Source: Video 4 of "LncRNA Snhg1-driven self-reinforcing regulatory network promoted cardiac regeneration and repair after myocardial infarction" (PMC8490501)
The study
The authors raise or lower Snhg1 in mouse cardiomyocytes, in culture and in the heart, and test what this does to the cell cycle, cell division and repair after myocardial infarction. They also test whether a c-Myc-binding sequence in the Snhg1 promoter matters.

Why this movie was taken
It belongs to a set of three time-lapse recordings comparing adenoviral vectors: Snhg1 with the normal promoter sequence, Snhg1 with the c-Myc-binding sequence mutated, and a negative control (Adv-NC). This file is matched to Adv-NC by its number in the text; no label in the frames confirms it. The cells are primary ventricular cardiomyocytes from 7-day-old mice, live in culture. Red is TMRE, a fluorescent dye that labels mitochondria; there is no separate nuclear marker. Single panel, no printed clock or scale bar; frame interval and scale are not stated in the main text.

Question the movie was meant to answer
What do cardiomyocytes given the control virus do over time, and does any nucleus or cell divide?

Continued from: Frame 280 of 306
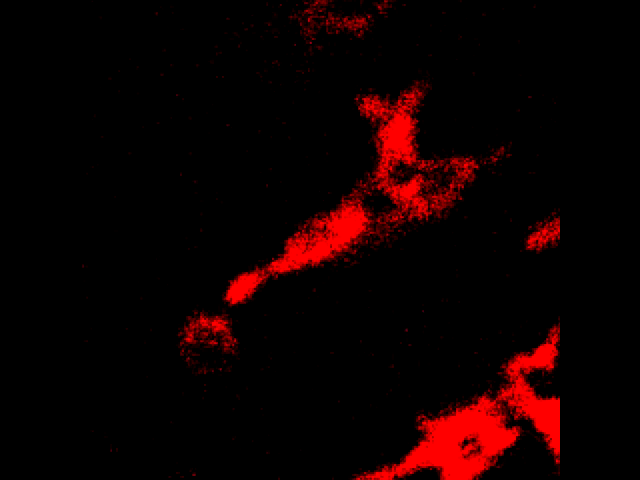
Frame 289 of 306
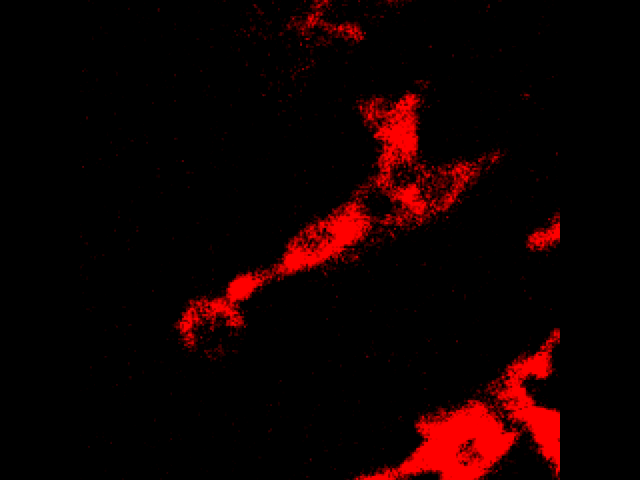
The weakly stained neighbour advances toward the central myocyte, supporting the suggestion that its mitochondrial cap marked the side of its next move. The cap first fills in and edges toward the long process, then opens into a brighter arc around a large dark centre, probably the nucleus, until its mitochondria abut the process's bulb. The cell has probably met or slipped past the process tip. TMRE shows no plasma membranes, so touching, overlap and a junction cannot be told apart, and nothing shows mitochondria passing between them. The arc stays in one piece, with no sign of division.

The central myocyte, or pair, stays anchored and energized. Mitochondria fill the neck of its long process, then thin again as the bulb becomes rounder, so this is reversible traffic rather than pinching. The strand beside the lower gap likewise thickens, then frays. The dim area in the lower body returns in place, keeping a nucleus there plausible, and no myocyte visibly divides.

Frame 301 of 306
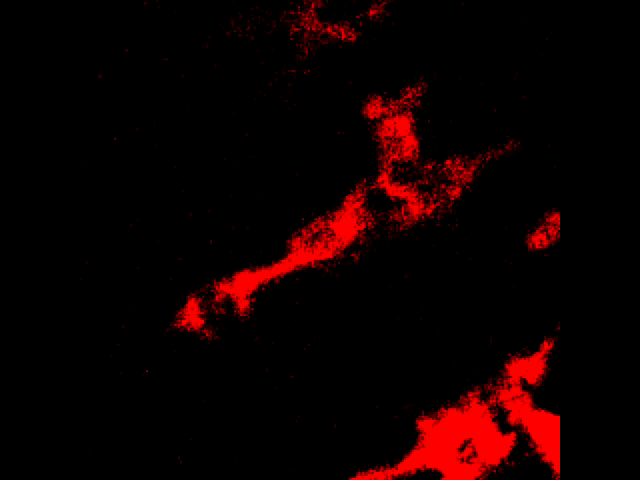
The central myocyte, or pair, refills its long process with energized mitochondria. The bulb first lengthens back toward the cell body while the neck stays thin, then the neck fills quickly late in the interval, making one continuous strand. Mitochondria probably move along microtubules in the process; thickening of the process is also possible. This again argues against pinching. The upper body's TMRE drops by almost a third and then only partly recovers, so a partial loss of membrane potential, a focus change, or a shift of mitochondria toward the process all remain possible. Mitochondria also join into a band between the upper and lower gaps, neither of which splits.

The weakly stained neighbour stays at the process tip while its mitochondria concentrate at two places, a dense group on the side away from the myocytes and a short prong against the bulb. The arc between them thins, so it no longer looks intact. Redistribution around a nucleus explains this better than division, since the groups do not move apart. Where the signals merge, TMRE cannot assign the prong to either cell. No cell visibly divides.

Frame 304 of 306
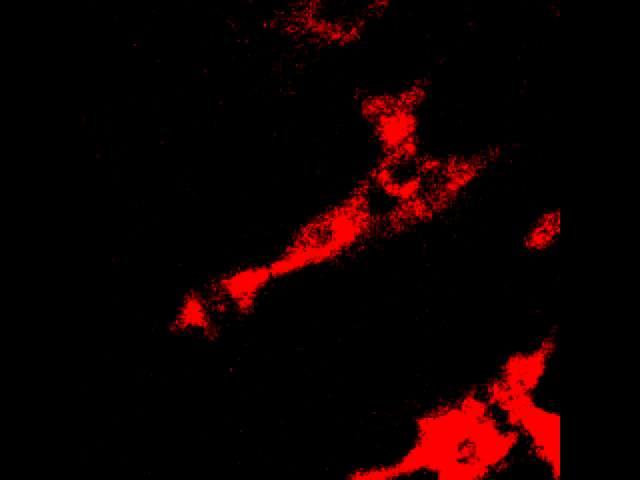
The central myocyte, or pair, changes in one step, because this short interval holds only one new image and its first frames repeat the last one. TMRE in the long process narrows to a thin point just behind the bulb, while the bulb and the rest of the neck stay strongly stained, so the continuous strand of the last note is interrupted only locally. Mitochondria have probably shifted out of this narrow stretch. A local thinning of the process is also possible, but earlier refilling argues against a permanent pinch, and no nucleus is seen parting here.

In the same step, mitochondria gather into a dense mass in the upper body and form a rounder ring around the upper gap, turning the band below it into a cup. Signal in the slender side arm shortens. The gaps themselves stay in place and do not split.

The weakly stained neighbour keeps its two mitochondrial groups at much the same distance, with sparse signal between them. This still fits one cell around a nucleus better than separating daughters. No cell visibly divides.

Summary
These postnatal cardiomyocytes stay anchored and retain TMRE throughout, while continually redistributing mitochondria within nearly fixed bodies. The central myocyte, or touching pair, keeps two dark gaps from frame 1 to 304. A third patch, faint at the start, stands out from about frame 64 and varies, as does a dim area in the lower body. Its TMRE falls by about three-tenths between frames 58 and 91, partly recovers by 250 and dips again near 295; an unlabelled cell at the field's edge does not dim with it, so this is not simple bleaching. Its long process creeps back slowly, then shortens abruptly between frames 247 and 250. The large nearby myocyte keeps one ringed gap and extends its margin, mostly late.

The weakly stained neighbour, perhaps a non-myocyte, behaves differently. It compacts (46–52), stretches into two unequal mitochondrial groups (70–97), then returns to one ring (136–151). It crawls to the field's edge, stalls and thins (196–232), regathers (250–265) and reaches the process tip (289). Its cycles fit protrusion followed by rear contraction around one nucleus. By frame 304 its mitochondria again form two groups beside the tip. Another weakly stained cell comes into view beyond the upper short arms, clearly from about frame 187.

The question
The movie answers this partly. No myocyte visibly forms a furrow or separates into two, and the central cell's gaps persist without splitting (frames 1, 79, 151, 250, 304). The only division-like event, the neighbour's two groups at frames 70–97, ends as a single ring by 136–151; its last grouping is unresolved when the movie ends. In another of the paper's recordings (Video 1), a myocyte with one dark centre comes to hold two, each ringed by mitochondria, while staying elongated. Nothing like that persists here, and it shows that absence of rounding alone would not exclude division.

Nuclear division is not excluded. TMRE shows neither DNA nor plasma membrane, mitochondria can cover nuclei, and dark gaps are unreliable counts. Few cells are followed, the 306 frames hold only 102 distinct images, the time interval is unknown, and the Adv-NC identity is inferred. This movie alone cannot show an Snhg1 effect.

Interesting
First, the neighbour repeatedly spreads, compacts and reverses direction beside stationary myocytes. It could be a fibroblast or a less mature myocyte. I am confident about the motility, not the identity; staining afterward for vimentin and cardiac troponin T would test it. Rounding outside mitosis is known in other cells that partly lose adhesion (PMC10165398), so its compact phases need not signal division.

Second, the long process's neck repeatedly loses and regains mitochondria, and its tip shortens abruptly in the same step as the neighbour's collapse (247–250). The neck changes could reflect microtubule transport or changing thickness, and the shared step could be release of a contact or coincidence. I am confident of the timing, but not of the cause. A membrane marker with a potential-independent mitochondrial label, with and without nocodazole, could separate these, although nocodazole may also alter cell shape.

Third, the large myocyte's margin beside its ringed gap grows from small specks (frame 79) to a corner (250) and a broader edge (304), and its stained area rises by about a third after frame 52. It may be spreading without dividing, or mitochondria may be filling existing cytoplasm. I am moderately sure of growth; a membrane dye and an actin reporter would test it.

